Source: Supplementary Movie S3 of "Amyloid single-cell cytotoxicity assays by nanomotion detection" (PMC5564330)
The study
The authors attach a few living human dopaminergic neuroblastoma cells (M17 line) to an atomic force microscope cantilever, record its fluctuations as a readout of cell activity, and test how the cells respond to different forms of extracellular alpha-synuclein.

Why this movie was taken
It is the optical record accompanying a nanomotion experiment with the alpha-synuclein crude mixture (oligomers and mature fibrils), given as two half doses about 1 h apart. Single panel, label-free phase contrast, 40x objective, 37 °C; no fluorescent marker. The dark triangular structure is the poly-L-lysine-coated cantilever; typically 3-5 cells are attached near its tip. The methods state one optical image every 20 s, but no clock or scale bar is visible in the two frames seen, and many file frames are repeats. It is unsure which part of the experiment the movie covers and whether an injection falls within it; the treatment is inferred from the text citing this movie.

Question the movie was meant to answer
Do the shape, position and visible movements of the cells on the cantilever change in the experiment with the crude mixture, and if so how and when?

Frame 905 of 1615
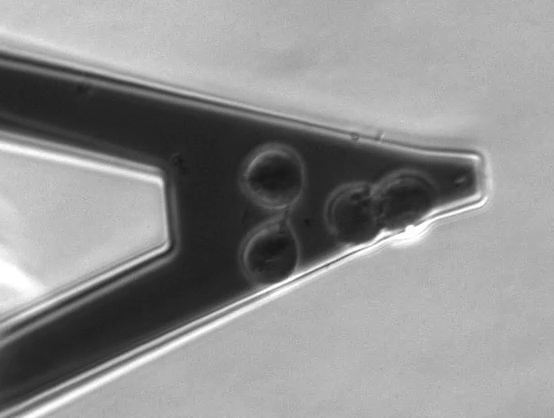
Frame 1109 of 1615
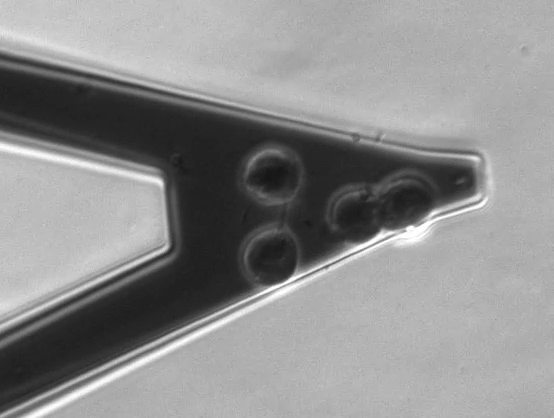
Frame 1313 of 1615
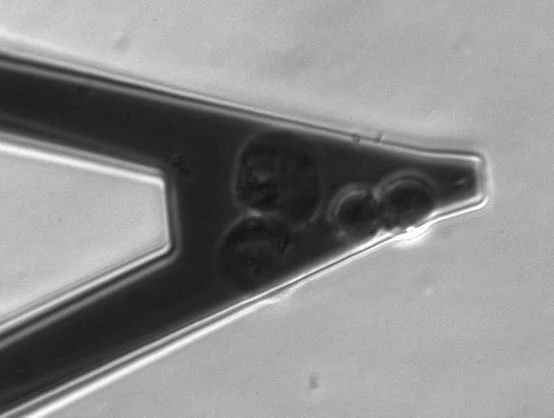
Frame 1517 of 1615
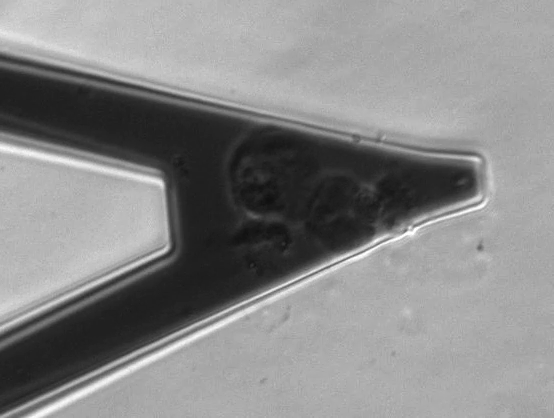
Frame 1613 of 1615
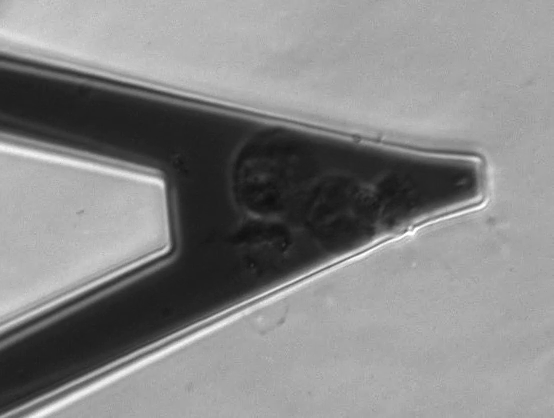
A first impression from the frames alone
Swelling passes from neighbour to neighbour rather than hitting all cells at once. The far fork cell balloons first (about 1180-1244). Its partner swells after they touch again (1244-1290) and bursts between 1313 and 1336. The former overhanging cell and the tip cell are visibly swollen only by 1382, and the tip cell is lost by 1474. All four share one bath, so a common insult with independent tolerance must produce this spatial order by chance. The alternative is that a failing cell harms its neighbour, through contact or released ions, ATP, lipid peroxides or proteases. In other cultures, ferroptotic death with swelling is known to spread between neighbours; applying it here is a guess. Four cells in two touching pairs cannot separate these ideas.

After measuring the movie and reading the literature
Dying cells swell at staggered times, not relayed
In one film, four nerve-like cells on a tiny lever swell and fail at different times, but the far tip cell visibly fails before the nearer one, so the film does not show damage passing from each cell to its nearest neighbour.

What could not be tested comes first: cause and mechanism. There is one lethal movie with four cells, no reporter and no perturbation. The count is therefore 4 of 4 cells in 1 of 1 lethal movie, and nothing here extends to other levers.

Seen: all four cells change from round, bright-haloed bodies to dim, enlarged or ruptured ones at staggered times. The stretch is clean: no jump after ~295, and a common drift of 1.65 px. The far fork cell A balloons first. Its partner B enlarges fast at 1240-1270 and collapses at 1312-1315.

The relay fails on visible order. The tip cell D deforms and bulges before C, which lies nearer the fork pair. For equal falls in self-correlation of 0.05 or more, D precedes C in 20 of 20 comparisons, and in 16 of 16 when disc size is varied. The contrary result must stand beside this: for the smallest fall, 0.02, C precedes D in 3 of 4 windows. C may thus alter slightly earlier without enlarging, which would restore the chain order. Of 24 possible orders 4 are chains; the visible order is not one, and 83% of random orders are as compact or more so.

Within the fork pair, I withdraw my earlier statement that B starts no later than A. A leads in 25 of 30 equal-fall comparisons, with 4 ties and 1 for B, and by rim position. B's smaller change does precede the broad contact of 1225-1243 in 5 of 5 windows. But the pair was joined long before, so this does not clear contact. The source's Fig 1c shows a lever with the same layout and describes four cells linked by neurites, so the pairs were not isolated either.

The most economical account, about 65%, is a shared insult with individual tolerance and terminal osmotic swelling; this is inferred. Harm within touching pairs (20%) remains possible: 2 of 2 pairs fail close together, with a one-in-three chance for the first pair.

The paper already reports swelling and explosion in this movie but no order. Its Fig 5b shows dye entering one central cell and then neighbours on another lever, where adjacency is nearly forced. Spread of ferroptosis by contact or as a wave across gaps is established elsewhere; nothing here identifies it. S1 and S2 show no ballooning in sampled frames. Supplement figure images could not be displayed.

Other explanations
1. Harm within each touching pair: ~20%. For: A leads B; B accelerates at 1240-1250 as broad contact forms; C follows D by ~15-25 frames; ferroptosis can spread through membrane contact. Against: B's first change precedes broad contact (5 of 5 windows), but A and B were joined all along, so this does not exclude it. Only 2 pairs.
2. Factor released by B's collapse (1315) acting on D and C: ~8%. For: D changes ~20 frames later; ferroptotic death crosses 35-118 um gaps without contact. Against: nearer C visibly responds later; timing match noticed afterwards.
3. Relay through all cells in order: ~5%. For: C's slight change before D in 3 of 4 windows at the smallest fall. Against: D first in 20 of 20 larger-fall and 16 of 16 disc-size comparisons. Published ferroptotic waves run 5.5 um/min, which would cross an inferred ~40 um in under 10 min, against an inferred 30-50 min here.
4. Drift, focus or splice: <2%.
5. Local differences in aggregate dose or support: a form of the best explanation, not separable.

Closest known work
Nearest opened: PMC5564330 (source): same movie; reports swelling and explosion. Left as new: only the order of 4 cells in 1 movie, which supports no mechanism.
PMC11947162 (opened at passages): ferroptosis spreads to contacting neighbours, with reporters and contact disruption; none exist here.
PMC11639682 (opened at passages): ferroptotic waves at 5.52 um/min in RPE cells, crossing 35-118 um gaps; order and pace here differ.
PMC7492459 (opened at passages): alpha-synuclein oligomers, lipid peroxidation and ferroptosis in iPSC neurons; no neighbour sequence in the passages read.
PMC5563296 (opened at passages): extracellular alpha-synuclein nearly doubles ATP release in SH-SY5Y; apyrase did not change the calcium response; no neighbour sequence in the passages read.
PMC13503882 (abstract only): review of ferroptotic propagation.

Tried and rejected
Rim tracker jumped between halo rings; its onsets (A 1153, B 1162, C 1360, D 1360: A before B, C and D tied) were not used. Threshold rim worked for the left rims of A and B; it failed on A's right rim before ~1130, and on C and D. Self-correlation sees A's obvious ballooning, but detects any change of appearance, not swelling alone; its 4-SD rule favours quiet cells, so equal falls, several windows and disc sizes were added. Early windows put A's onset at 1090-1099, which is ordinary motion or slow change. Withdrawn: B no later than A. Only every third file frame was available.

